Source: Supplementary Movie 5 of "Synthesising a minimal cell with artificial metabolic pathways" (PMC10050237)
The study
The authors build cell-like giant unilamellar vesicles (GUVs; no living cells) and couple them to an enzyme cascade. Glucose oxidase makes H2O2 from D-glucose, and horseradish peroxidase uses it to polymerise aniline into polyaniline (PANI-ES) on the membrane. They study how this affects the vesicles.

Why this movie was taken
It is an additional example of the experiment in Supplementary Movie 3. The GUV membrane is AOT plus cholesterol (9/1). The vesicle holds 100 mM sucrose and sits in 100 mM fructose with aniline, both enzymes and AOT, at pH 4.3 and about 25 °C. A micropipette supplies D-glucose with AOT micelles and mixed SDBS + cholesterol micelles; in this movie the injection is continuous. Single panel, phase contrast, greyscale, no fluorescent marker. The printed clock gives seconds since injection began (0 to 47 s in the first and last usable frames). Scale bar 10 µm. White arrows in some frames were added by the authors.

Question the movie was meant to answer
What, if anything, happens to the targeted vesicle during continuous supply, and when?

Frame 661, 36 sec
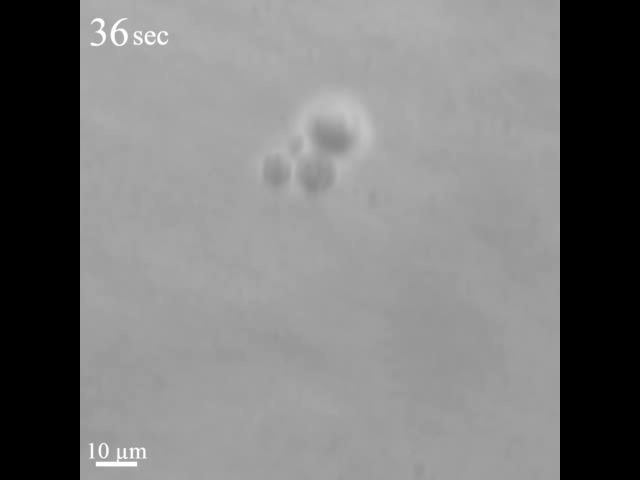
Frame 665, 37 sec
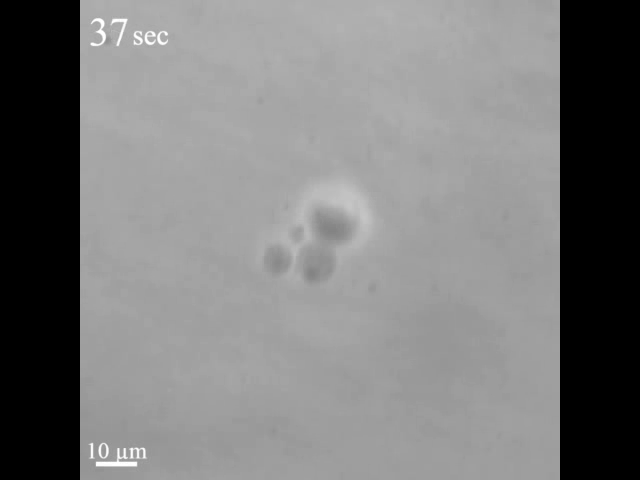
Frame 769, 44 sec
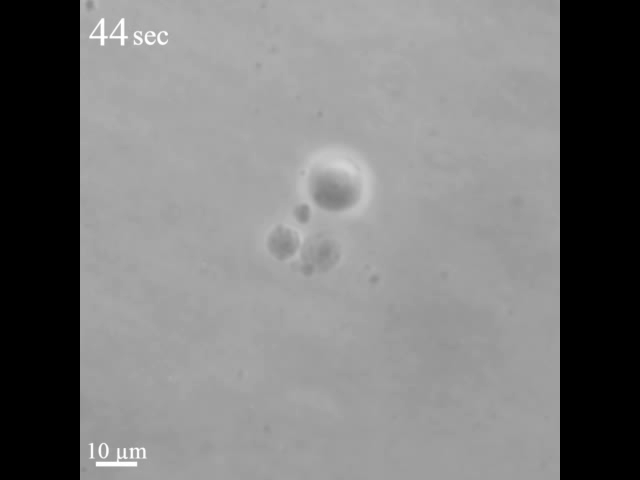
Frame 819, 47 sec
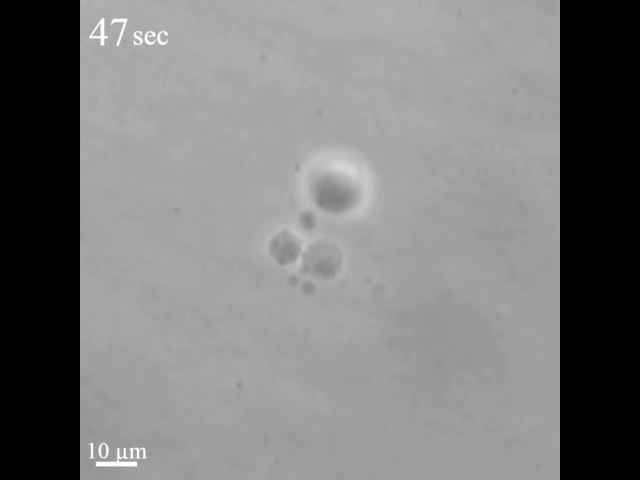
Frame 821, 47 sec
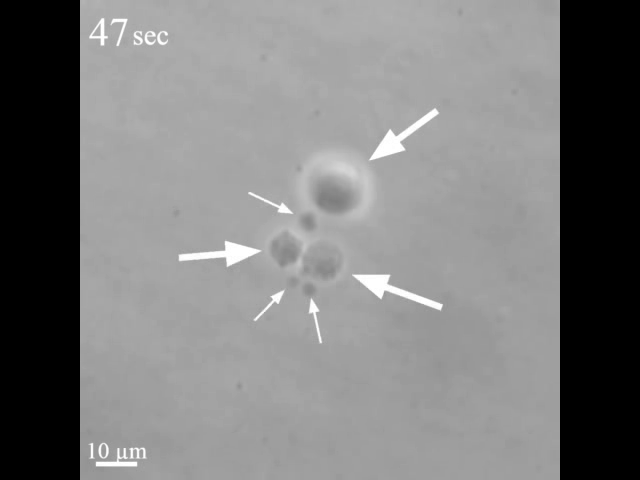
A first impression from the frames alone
One cleft appears to release a series of small bodies, starting from a finger-like protrusion. Seen: a thin finger appears in the cleft by 38 s, a round body of about 3 µm sits there at 44 s and is clear of the surface by 46-47 s, and a 2 µm body and another dark spot follow from the same place. Necks are not resolved, and the 40-42 s interval is out of focus. Established: membrane tubes with surplus area or an expanded outer leaflet can pearl into chains of small vesicles. Inference: repeated release from one site suggests a lasting hotspot, such as an old division scar, a cholesterol-rich or PANI-ES-rich patch, or a place where micelles collect. Random budding over the surface would not predict this.

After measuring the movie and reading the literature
Tiny vesicles appear between two artificial daughter cells
In one vesicle cluster a finger and later three small bodies appear in the same gap, but whether they were released one after another from a lasting hotspot is untested, and the paper already reports that late-generation vesicles shed small vesicles.

The tests that a hotspot needs cannot be run here: there is one cleft, no membrane dye, no z-stack and no map of earlier necks, and the key three seconds are out of focus. What follows is what can be seen.

By about 37 s the vesicle has become three daughters. In the lower gap beside the middle one, a finger is detected in 8 of 8 measured frames from 673 to 701, and not at 665 or 669. Its measured spot moves slightly back towards the rim by 693-701, which does not favour steady growth. Frames 707-751 are then blurred. At 755 a round body about 3 µm wide is already at the edge; it is found in 17 of 17 frames and moves outward, mostly by 795. Bodies of about 2.3 and 1.8 µm are found in 13 and 14 of 17 frames.

Their order is open. Weak hits place both smaller bodies there within about a second of refocus, but such weak hits also occur in the background. A stricter threshold gives 755, 779 and 791, a sequence like the first reader's. However, an independent mark in the neighbouring daughter doubles in contrast over the same frames, so better focus could make the sequence.

Site reuse is mixed too. Bodies 2 and 3 share the finger's azimuth, which favours it; body 1 is 15-35° away. Other buds sit in the upper cleft about 8 s earlier, on the small daughter and on the large one. These show that budding is not confined to this cleft, but do not exclude a bias on the middle daughter.

Among the other four cholesterol movies, all four show attached buds, but only Movie 2 shows a finger and several bodies in a daughter-daughter cleft. Movie 6 has a one-sided group on a vesicle that had not divided in view, so a division scar is not needed for grouping. Movie 1 shows none in eight sampled frames, a weak control.

The authors already report the event: relatively smaller GUVs at ~47 s, asymmetric fourth-generation division and small vesicles around a parent, and small vesicles in a gap in Fig. 4a. They tie asymmetry to high reduced spontaneous curvature. Other growing giant vesicles also bud. The finger and shared azimuth are undiscussed in the passages I read.

My judgement: the finger and bodies are real; sequence, parentage and cause are untested. The likeliest reading is ordinary late budding already in the paper, with hotspot at about one in ten.

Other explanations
1) Lasting hotspot (scar, Chol- or PANI-rich patch, micelle trap), about 10%. For: two of three bodies share the finger's azimuth; the strict-threshold order is sequential; 1 of 4 other cholesterol movies also buds in a cleft. Against: body 1 is 15-35° away; buds elsewhere; Movie 6 has a one-sided group on a vesicle with no division in view, which does not need a division scar; Movie 4 has bodies all round. No composition marker and no map of earlier necks, so cause is untested.
2) One tubule pearls into a chain: about 25%, as a form of the favoured explanation and not exclusive of it. For: finger-like start, bodies nearby. Against: no beaded tube or neck resolved, and the finger hit moves towards the rim before the gap.
3) Bodies above or below the middle daughter slide out or come into focus: about 12% for at least one. For: a dark spot overlies that daughter from about frame 601 and moves within its outline; bodies 2 and 3 start faint; an independent mark doubles in contrast too. Against: the finger is seen at the rim in focus.
4) Debris from outside: about 3%. No inward arrival was noticed by eye in 665-703 or 755-819, but particles drift through the field, bodies were not tracked formally and arrival in the gap cannot be excluded.

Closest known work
Nearest, opened: PMC10050237 (source). Same vesicles and same small bodies, with small vesicles in a cleft in Fig. 4a. Left over: the finger and the shared azimuth, neither discussed in the passages read.
PMC9224789 (opened in part, review): cites the earlier AOT/polyaniline/cholesterol self-reproduction and mentions pearling in light-switched vesicles; no site-reuse result in the passages read.
PMC6336860 (opened in part): giant vesicles bud and divide as phospholipid is made, and a no-precursor control was bordered by various small buds; different chemistry.
PMC7021675, PMC6096984 (abstracts only, not opened): curvature-controlled division; light-driven area gain with budding.
The authors' ref. 23 (multiple smaller vesicles) was not found by search and not opened.

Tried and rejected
First blob detector failed its positive control and was discarded for a check. First tracker crashed, rerun; it loses the cluster before the stage jump at 661-663, so earlier frames were judged by eye. Sequential release tested by contrast over time: inconclusive, because a strict threshold gives a sequence but focus rises too. Uniform against preferred site: cannot be tested with one cleft. 'Bodies only from this site' is rejected for the cluster as a whole, since buds sit elsewhere, but not for the middle daughter alone.

